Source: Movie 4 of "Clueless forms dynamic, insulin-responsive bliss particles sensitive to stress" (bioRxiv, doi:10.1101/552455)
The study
The authors film ovarian follicles dissected from adult Drosophila females to examine Clueless (Clu), a ribonucleoprotein needed for mitochondrial function. Earlier work showed that Clu forms cytoplasmic particles in female germ cells. They test how these particles behave under different conditions.

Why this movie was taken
It is a drug-treatment test in the description of particle behaviour. The follicle comes from a clueless CA06604 female, a GFP trap line; the white signal is Clu::GFP. If this is Movie 4, the follicle was incubated for 3 hours in colcemide, a microtubule destabilizer, in insulin-containing Schneider's medium before filming. Single panel, spinning disk microscope, 60x, room temperature. The printed clock runs from 00:00 to 03:30 (read as min:s), about 1 s per frame. Scale bar 40 µm.

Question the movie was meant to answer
How do Clu particles behave over time in a follicle treated with a microtubule destabilizer?

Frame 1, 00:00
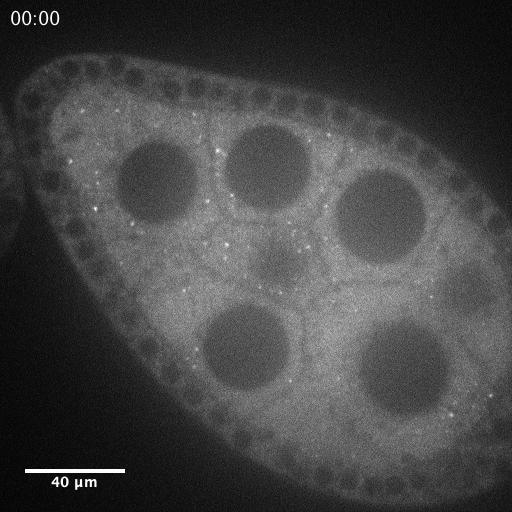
The follicle is a germline cyst wrapped in somatic epithelium, and this plane shows mostly nurse cells, the polyploid germ cells that make RNA, protein and organelles and send them through ring canals to the oocyte. Their nuclei, 33-37 µm across where they are cut near the middle, exclude Clu::GFP, as do the much smaller nuclei of the surrounding follicle cells; two smaller, blurred nuclei, in the centre and at the posterior edge, are cut near their caps. Faint dark seams mark the borders between nurse cells. No oocyte can be identified here; it probably lies beyond the field.

Clu is a ribonucleoprotein that supports mitochondrial function. Here it occupies two pools: a diffuse one filling the nurse-cell cytoplasm, dimmer in the follicle cells, and a particulate one of small bright foci. The foci are sparse and uneven, scattered through the cytoplasm, with several beside nuclei and near cell borders, and more in some nurse cells than in others.

In other work, dynein carries RNPs and organelles on nurse-cell microtubules, and moving microtubules also drag the cytoplasm along (PMC8896832). If this is the colcemide-treated follicle, those tracks should be largely depolymerized, so the test is whether particles still make directed runs or only jitter and drift. Particles evidently exist at the start, so any treatment has not abolished them. An untreated follicle in another movie of the same study shows several times as many, but it is a different follicle with different contrast, so a drug effect on number cannot be read from that.

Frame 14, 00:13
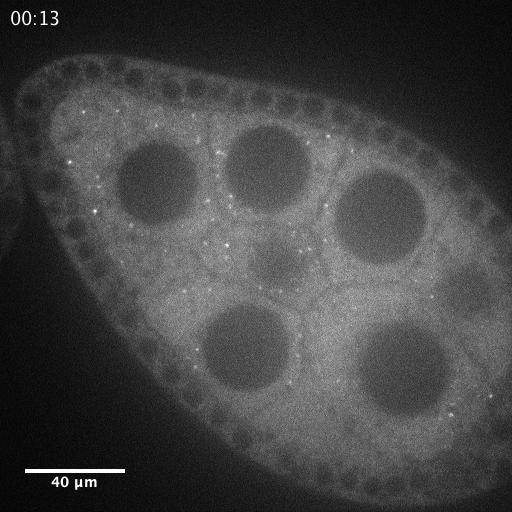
The Clu particles are nearly stationary. Over 13 s the brightest ones, including those in the anterior nurse cell, beside the upper nuclei and in the central cytoplasm, can still be matched one to one and have mostly shifted by less than 1 µm, in no consistent direction along the cytoplasm. In the untreated follicle of the same study, filmed at the same rate, many particles make straight runs, typically at 0.3-0.6 µm/s and up to about 1 µm/s, which would cover several micrometres in this time. No such run is evident among the particles that can be followed here.

That contrast fits loss of microtubule tracks, if this is the colcemide-treated follicle, leaving only confined jitter in a crowded cytoplasm. Tethering to mitochondria that have themselves stopped could look the same, since Clu particles associate with mitochondria and move more slowly when they do (PMC11370489). A few faint foci come into or leave view, for instance beside the upper nuclei, probably by moving through the thin focal plane rather than by assembling or dissolving. The persistence of the bright foci shows that the particles stay intact over this interval.

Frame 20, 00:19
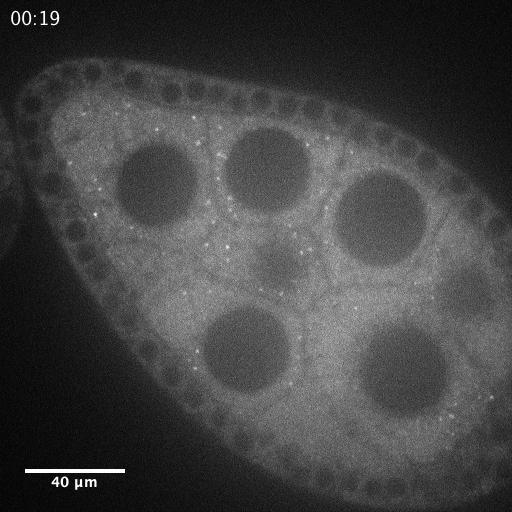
The Clu particles still make no visible directed runs. Over these 6 s the follicle slides by about 1 µm, slightly more at its anterior tip, and nurse-cell nuclei, follicle-cell nuclei and particles shift together. The bright particle near the anterior cell's edge, the pair on that cell's flank and the central focus keep nearly the same positions relative to neighbouring nuclei, so the movement is of the whole tissue and not transport within the cytoplasm.

Several foci change brightness, mostly by the last second. Two prominent anterior ones dim, one near the upper cell border brightens, and a new one appears beyond the posterior nucleus. Gains and losses coinciding with the tissue shift suggest that the follicle has moved slightly through the focal plane, so they are poor evidence for particles assembling or dissolving. The particles are behaving as if held in the cytoplasm, consistent with lost microtubule tracks if colcemide is present.

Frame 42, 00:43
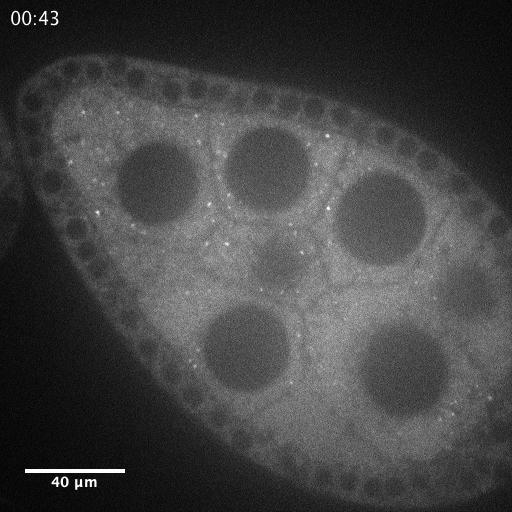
The Clu particles remain confined, and the longer interval strengthens that reading: over 24 s, transport at even 0.3 µm per second would have moved one about 7 µm. Instead, the bright particle at the anterior nurse cell's flank, the central focus and the one near that cell's upper border can be followed throughout, keeping their positions relative to nearby nuclei to within about 1 µm. Foci clustered along the nurse-cell borders also stay there, with no visible flow toward a neighbouring cell.

Most brightness changes come in the last few seconds. The focus above the anterior nucleus disappears, while two near the follicle tip and two beside the upper posterior nucleus brighten. Anterior follicle-cell nuclei sharpen at the same time, so the tissue has probably shifted through focus again, rather than particles assembling or dissolving.

Clu particles therefore appear to persist without long-range movement, as expected if colcemide removed their tracks, though tethering would also fit.

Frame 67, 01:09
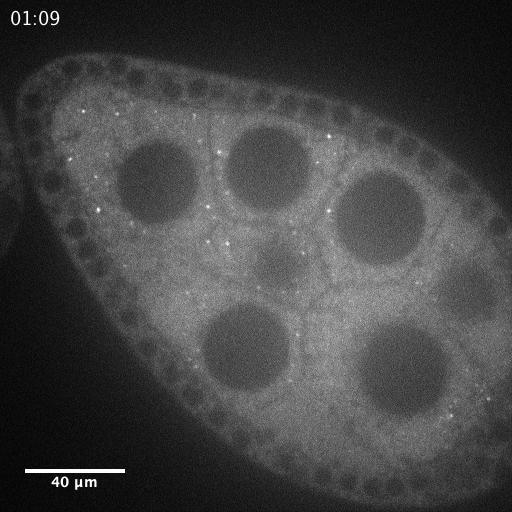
The Clu particles wander slowly but still make no long runs. Over 26 s the foci on the anterior nurse cell's outer flank and the one between its nucleus and the next nurse cell creep about 1 µm in opposite directions, while the nucleus between them barely moves. This motion therefore occurs at least partly within the cytoplasm, not just as whole-tissue drift. Its slow pace and lack of a shared direction suggest thermal jitter or gentle cytoplasmic stirring, as expected if colcemide removed the tracks; loose tethering would also fit.

Beside the upper nucleus, at the anterior cell's border, a focus that was already bright at 00:00, and dimmed when the follicle first slid, regains its brightness gradually over the interval while its close neighbour, nearer the nucleus, fades. Two particles side by side at slightly different depths would exchange brightness in this way as the tissue shifts through focus, so this is not evidence that a particle grew; no merging can be resolved. Most other bright foci persist, so the particles remain stable for over a minute.

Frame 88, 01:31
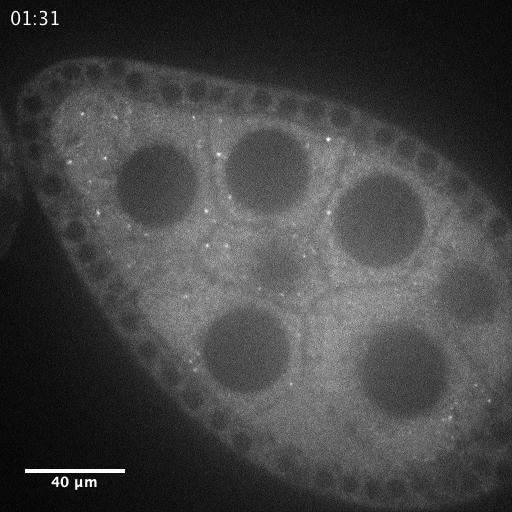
The Clu particles stay locally confined, but one shows a slow, persistent creep. The focus between the anterior nucleus and the next nurse cell moves away from that nucleus by a further 0.7 µm or so, continuing its earlier direction, and has now gone about 3 µm since 00:19; the foci on the outer flank hold their places relative to the nucleus to within about 0.5 µm. At roughly 0.05 µm/s this is far slower than typical motor-driven runs, and gentle stirring of the cytoplasm or chance wandering could produce it. The most mobile particle that can be followed, a faint one in the anterior cell's outer cytoplasm, creeps 2-2.5 µm away from the nucleus in 22 s, about 0.1 µm/s. Neither behaves like cargo on an intact track; tethering could restrain the others.

In the last several seconds the tissue again shifts by almost 1 µm and some follicle-cell nuclei sharpen. A faint focus in the anterior cytoplasm brightens in place while the outer-flank focus dims, so focal change explains this better than assembly or dissolution. Most bright particles remain intact.

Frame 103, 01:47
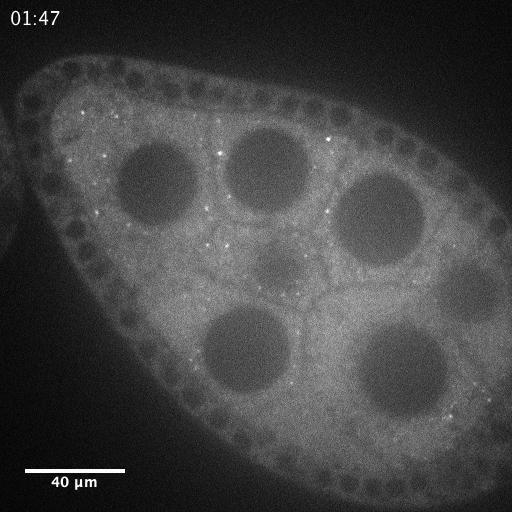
The Clu particles remain confined. Over these 16 s the bright foci around the anterior nucleus, the pair in the central cytoplasm and those near the upper nuclei all persist, mostly within about 1 µm of their earlier positions. The clearest mover is a faint particle in the anterior cell's outer cytoplasm, which creeps roughly 2 µm toward the nucleus in the first 10 s and then fades. If it is the particle that earlier crept outward, it has reversed, as expected for random wandering or gentle stirring. Its pace, about 0.2 µm/s, does not exclude a brief motor-driven step, but no particle makes a sustained run. This fits tracks lost to colcemide, if present, though tethering could also restrain the others.

The small central nucleus and the border beneath the upper nucleus become sharper, so the optical section has probably shifted slightly. The brightening of the focus between the first two nuclei is therefore weak evidence that it gained Clu.

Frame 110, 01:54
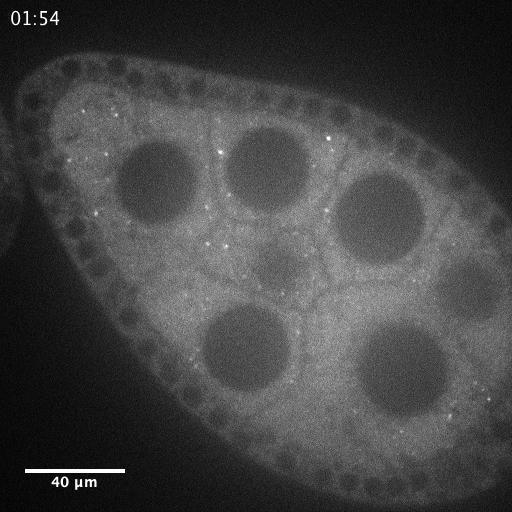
The Clu particles remain confined, with no new behaviour in these 7 s. The bright focus between the first two nurse-cell nuclei, the central pair and the one beside the upper border all persist, mostly within about 1 µm of their earlier positions. The anterior nucleus and the foci at the cell's tip shift together by somewhat less than 1 µm, so part of even this small movement belongs to the tissue. A run at 0.5 µm/s would have covered 3-4 µm, and none is evident among the particles that can be followed.

The particle below the lower central nucleus fades, while faint ones appear near the anterior tip and below the posterior nucleus. Some follicle-cell nuclei blur as well, so a slight focal change again explains this better than Clu assembling or dissolving. Intact but nearly immobile particles fit tracks lost to colcemide, if present, though tethering remains possible.

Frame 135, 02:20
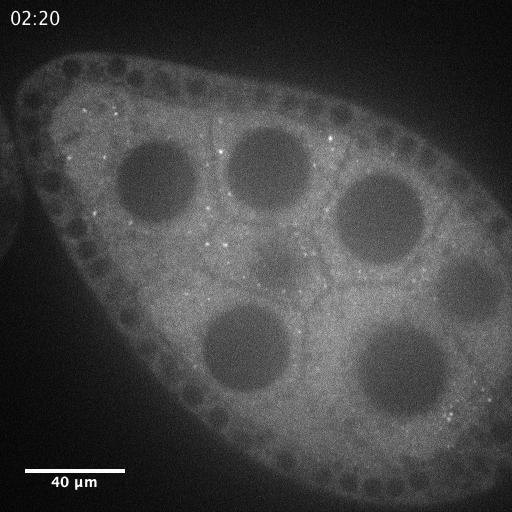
The Clu particles stay confined over a longer, 26 s window. The focus between the first two nurse-cell nuclei and the central pair hold their places to within about 0.5 µm throughout, whereas even 0.3 µm/s transport would have carried them about 8 µm. The focus near the upper border shifts by just under 1 µm, much of it shared with the neighbouring nuclei, while a fainter particle in the anterior cell creeps about 1.5 µm. The two central particles, only about 7 µm apart, change their spacing by no more than about 0.3 µm, which argues against strong cytoplasmic stirring there.

Near the lower posterior nucleus, one elongated focus gives way to two about 2.5 µm apart. Probably two close particles drifted apart or one came into focus; splitting is not resolved. The focus beside the third nucleus dims gradually. The blurred nucleus at the posterior edge meanwhile widens from about 24 to 25 µm, continuing a slow growth since the start, and the third nucleus narrows slightly, so the follicle is tilting slowly through the focal plane and the dimming need not mean that Clu dispersed. Particle stability with little movement fits lost tracks if colcemide is present, but such steady positions also keep tethering plausible.

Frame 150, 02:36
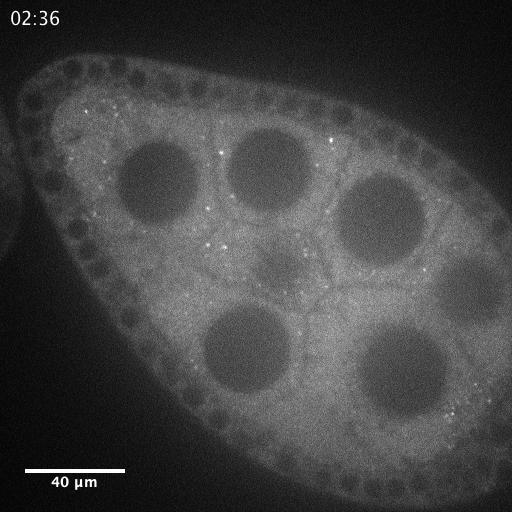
The Clu particles remain confined for another 16 s. The focus between the first two nurse-cell nuclei and the one just above the central pair move about 0.5 µm or less, whereas transport at 0.3 µm/s would have carried them about 5 µm. One of the central pair creeps just under 1 µm while its partner barely moves, a small independent displacement consistent with jitter in the cytoplasm. The anterior nucleus and the brightest focus at that cell's tip shift together by about 0.5 µm, so that movement belongs to the tissue. The faint particle in the anterior cell's outer cytoplasm creeps about 1.5 µm posteriorly, again far too slowly for a motor-driven run.

The anterior cell's outer-flank focus fades gradually over the second half of the interval, and another along that side dims with it, while below the third nucleus a focus brightens steadily and stays bright. The nucleus at the posterior edge continues to widen, so the tissue is still tilting through the focal plane, which probably explains both the anterior losses and the posterior gain, though partial dispersal of Clu cannot be excluded. Persistent, nearly immobile particles fit lost tracks if colcemide is present; tethering remains an alternative.

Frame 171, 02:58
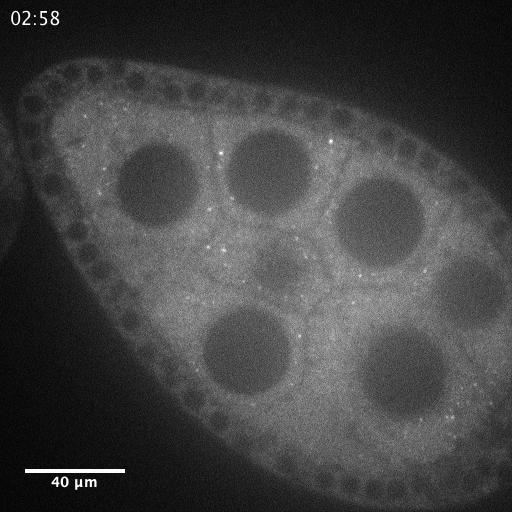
The Clu particles remain confined over 22 s, long enough for transport at 0.3 µm/s to cover about 6-7 µm. The focus between the first two nurse-cell nuclei and the one near the upper border shift by about 0.5 µm or less. In the central pair the two particles draw together by about 0.4 µm, a small independent motion that fits jitter. In the anterior cell's outer cytoplasm, by contrast, two foci creep posteriorly together by 2-3 µm, at about 0.1 µm/s. A dark structure at that cell's tip and the overlying follicle cells shift the same way by 1-1.5 µm, so most of this is the anterior end deforming and carrying its cytoplasm along, not transport of individual particles. In the last few seconds the nurse-cell nuclei also slide by 0.5-1 µm.

Below the third nucleus a second focus brightens gradually through the interval, beside one that was already bright, while the weak foci on the anterior cell's outer flank disappear. The nucleus at the posterior edge keeps widening, so slow tilting through the focal plane probably explains both, although dispersal of the flank foci remains possible. Stable, nearly immobile particles still fit lost tracks if colcemide is present, with tethering not excluded.

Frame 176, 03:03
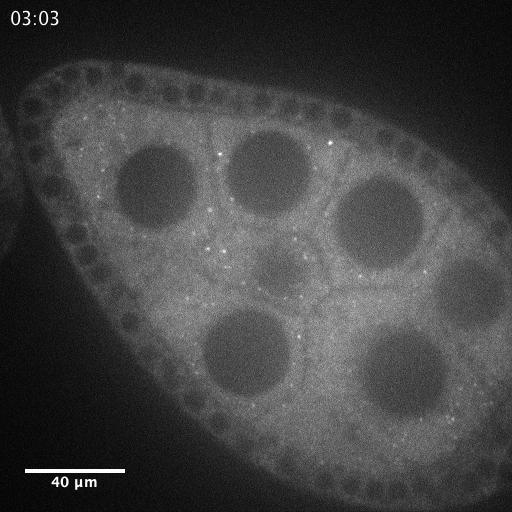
The Clu particles remain confined, and what little movement occurs in these 5 s is mostly the follicle's own. The anterior and lower nurse-cell nuclei, the follicle-cell nuclei along the upper side, the focus between the first two nuclei and the one near the upper border all shift the same way by about 0.5-1 µm, continuing the earlier slide. The central pair keeps its spacing to within about 0.5 µm, so its earlier approach has not developed into a merger. The interval is too short to rule out slow transport, but a run at 0.5 µm/s would have covered about 2.5 µm, and none is evident among the bright foci.

A faint focus emerges below the anterior nucleus, while one to the right of the small central nucleus, in the neighbouring nurse cell, is lost. Nurse-cell borders nearby sharpen, so a focal change probably explains both. Stable particles without runs still fit lost tracks if colcemide is present, with tethering not excluded.

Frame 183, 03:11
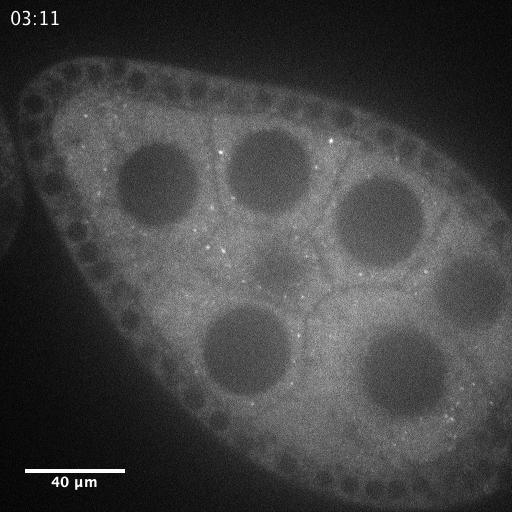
The Clu particles remain confined, and most of the small displacement in these 8 s belongs to the follicle, which now reverses the slide of the preceding seconds. After a brief pause, the anterior and lower nurse-cell nuclei, the focus near the upper border and foci around the anterior nucleus move back roughly together by about 0.5 µm, and the follicle cells at the tip by nearly 1 µm, largely in the last second or two. The central pair moves slightly less and keeps its spacing of about 6.4 µm, so it is neither merging nor being pulled apart. A run at 0.5 µm/s would have covered about 4 µm, and none is evident among the foci that can be matched.

Also near the end, the focus above the central pair dims. The border between the first two nurse cells sharpens at the same time, so focal change explains this better than Clu dispersing. Particles that follow the tissue out and back without gaining or losing ground behave as passive inclusions in the cytoplasm. That still fits lost microtubule tracks, if colcemide is present, but does not exclude tethering.

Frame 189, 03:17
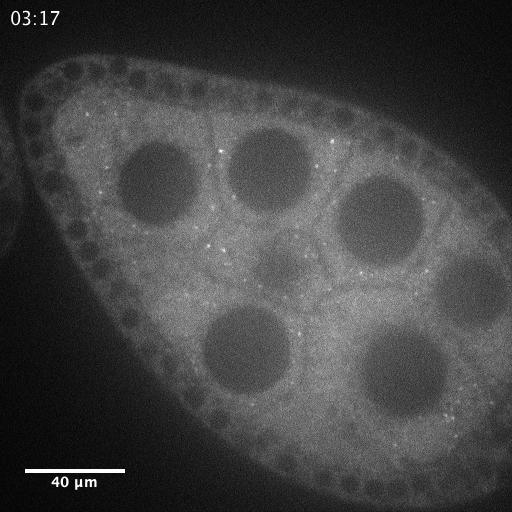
The Clu particles show no new behaviour in these 6 s: they remain intact and confined, and nearly all the displacement belongs to the follicle. The anterior nucleus, the focus between the first two nurse-cell nuclei, the one at the follicle tip and those below the third nucleus shift roughly the same way by about 0.5-1 µm. The central pair keeps its spacing of about 6 µm. A run at 0.5 µm/s would have covered about 3 µm, and none is evident among the foci that can be matched.

Faint foci become visible beside the border between the first two nurse cells and on the far side of the third nucleus, while those near the lower nucleus and below the small central nucleus dim or vanish. The nurse-cell border below the third nucleus blurs too, so a focal change probably explains these better than Clu assembling or dispersing. Lost microtubule tracks, if colcemide is present, and tethering both still fit.

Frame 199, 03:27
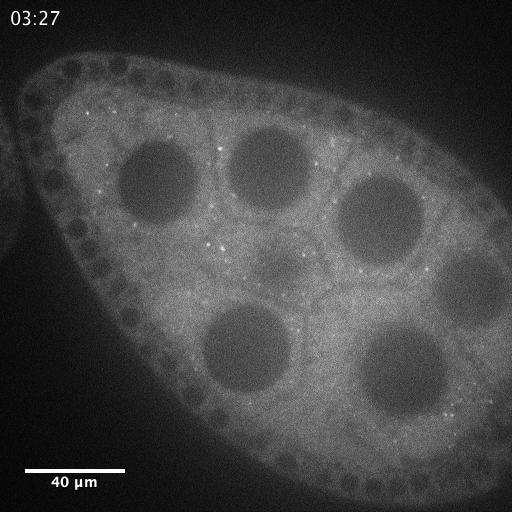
The Clu particles stay confined in these 10 s. The focus between the first two nurse-cell nuclei, the central pair and the one beside the posterior nurse-cell nucleus all shift by about 0.5-1 µm in the same direction as the neighbouring nuclei, so the follicle accounts for most of the motion. The central pair's spacing changes by less than 0.5 µm, to about 6 µm, whereas a run at 0.5 µm/s would have covered about 5 µm.

The long-lived focus near the upper border fades into a faint smudge, while foci at the follicle tip and beside the anterior nucleus brighten. Follicle-cell nuclei near the fading focus blur too, so it probably left the focal plane, although dispersal cannot be excluded.

Across nearly three and a half minutes, many bright particles have persisted without a sustained run, whereas particles in the study's untreated follicle run repeatedly over the same length of time. That fits microtubule-dependent transport lost to colcemide, if present; tethering to organelles that have also stopped would be hard to tell apart from it.

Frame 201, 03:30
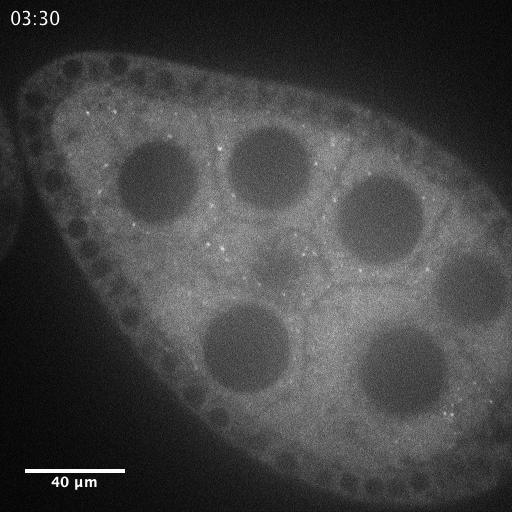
The Clu particles remain in place as the recording ends. Over these 3 s, the focus between the first two nurse-cell nuclei, the central pair and the foci flanking the second and third nuclei move less than about 0.5 µm. The nuclei also barely move, so the follicle's earlier slide has paused. A run at 0.5 µm/s would have covered about 1.5 µm, and none is evident among the foci that can be matched.

The focus beside the lower nucleus fades within about a second, while faint ones emerge around the small central nucleus and one at the follicle tip brightens. Nurse-cell borders near the small central nucleus look sharper, so a slight focal change probably explains these better than Clu assembling or dispersing.

Overall, Clu particles persisted for 3.5 min with only slow local wandering of up to about 3 µm and no runs, unlike those in the study's untreated follicle. If colcemide is present, Clu particles need microtubules to travel but probably not to hold together once formed. Whether they now float free or are attached to other stalled structures cannot be told here.

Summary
Nurse cells, the polyploid germ cells that supply the oocyte, fill this follicle beneath a follicular epithelium. Clu::GFP is excluded from their nuclei and occupies a diffuse cytoplasmic pool plus sparse bright particles. In other work, microtubules and dynein move RNPs, organelles and even bulk cytoplasm in nurse cells (PMC8896832); colcemide, if present, should have removed those tracks.

Particles are present at 00:00, and about as many are visible at 03:30. Several can be followed throughout: the one between the first two nuclei stays within about 1.3 µm of its average place relative to the second nucleus. Others creep 1-3 µm at about 0.1 µm/s or less, some reversing, as near 01:31-01:47. The follicle itself rocks, sliding and returning three times (furthest near 00:25-00:36, 01:37 and 03:03), by 1-1.5 µm at the anterior nucleus and over 2 µm at the tip the last time. It also tilts steadily through the focal plane: the nucleus at the posterior edge widens from about 21 to 28 µm. This probably explains why the outer-flank particle fades after 02:20 and the upper-border one near 03:27, while foci below the third nucleus brighten. Particle turnover therefore cannot be measured. No matched particle makes a sustained run.

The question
Clu particles persist but hardly move: they jitter or creep locally, without long-range transport or overall loss. The frames at 00:00, 01:09, 02:20, 03:03 and 03:30 show this best, because the same landmark particles keep their neighbours despite tissue movement. In the study's untreated follicle (Movie 1), filmed at the same rate, about a third of the particles followed make straight runs of more than 2 µm within 8 s, mostly at 0.3-0.6 µm/s; none does here. The odd clock is not a reason to doubt the match, because Movies 1 and 5 carry the same 201 frames and 03:30 clock under stated durations of 200 and 120 s. The treatment is thus probable, but microtubules are not labelled and one follicle is compared with another. Loss of tracks is the simplest reading. Attachment to stalled organelles could add to it: mitochondria in the colcemide-treated follicle of Movie 3 also rearrange far less than in the untreated one of Movie 2. Existing particles probably do not need microtubules to stay together; whether new ones need them to form is untested.

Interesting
1. The central pair closes steadily from about 8.5 µm apart at 00:00 to 6 µm at 03:30, a trend that the short intervals hid. This could be chance wandering, weak cytoplasmic flow, tissue deformation or tilt. I am confident of the approach in this plane, not its cause. Three-dimensional tracking with labelled microtubules and actin could separate these.

2. Particles are uneven among nurse cells, and a group stays beside the posterior nucleus throughout. They might be anchored to local mitochondria, since Clu particles associated with mitochondria move more slowly (PMC11370489), or reflect differences between sister cells. The pattern is clear in this plane only; whole-follicle stacks with a mitochondrial dye would test it.

3. Follicle cells contain diffuse Clu::GFP but show no comparably bright particles here. They are able to form them, because the study's Movie 5 shows many in follicle cells viewed face-on. The treatment, this follicle's stage or state, or the edge-on view might explain the difference. I am fairly sure of the absence in this plane, unsure of the reason; face-on views of treated and untreated follicles would test it.

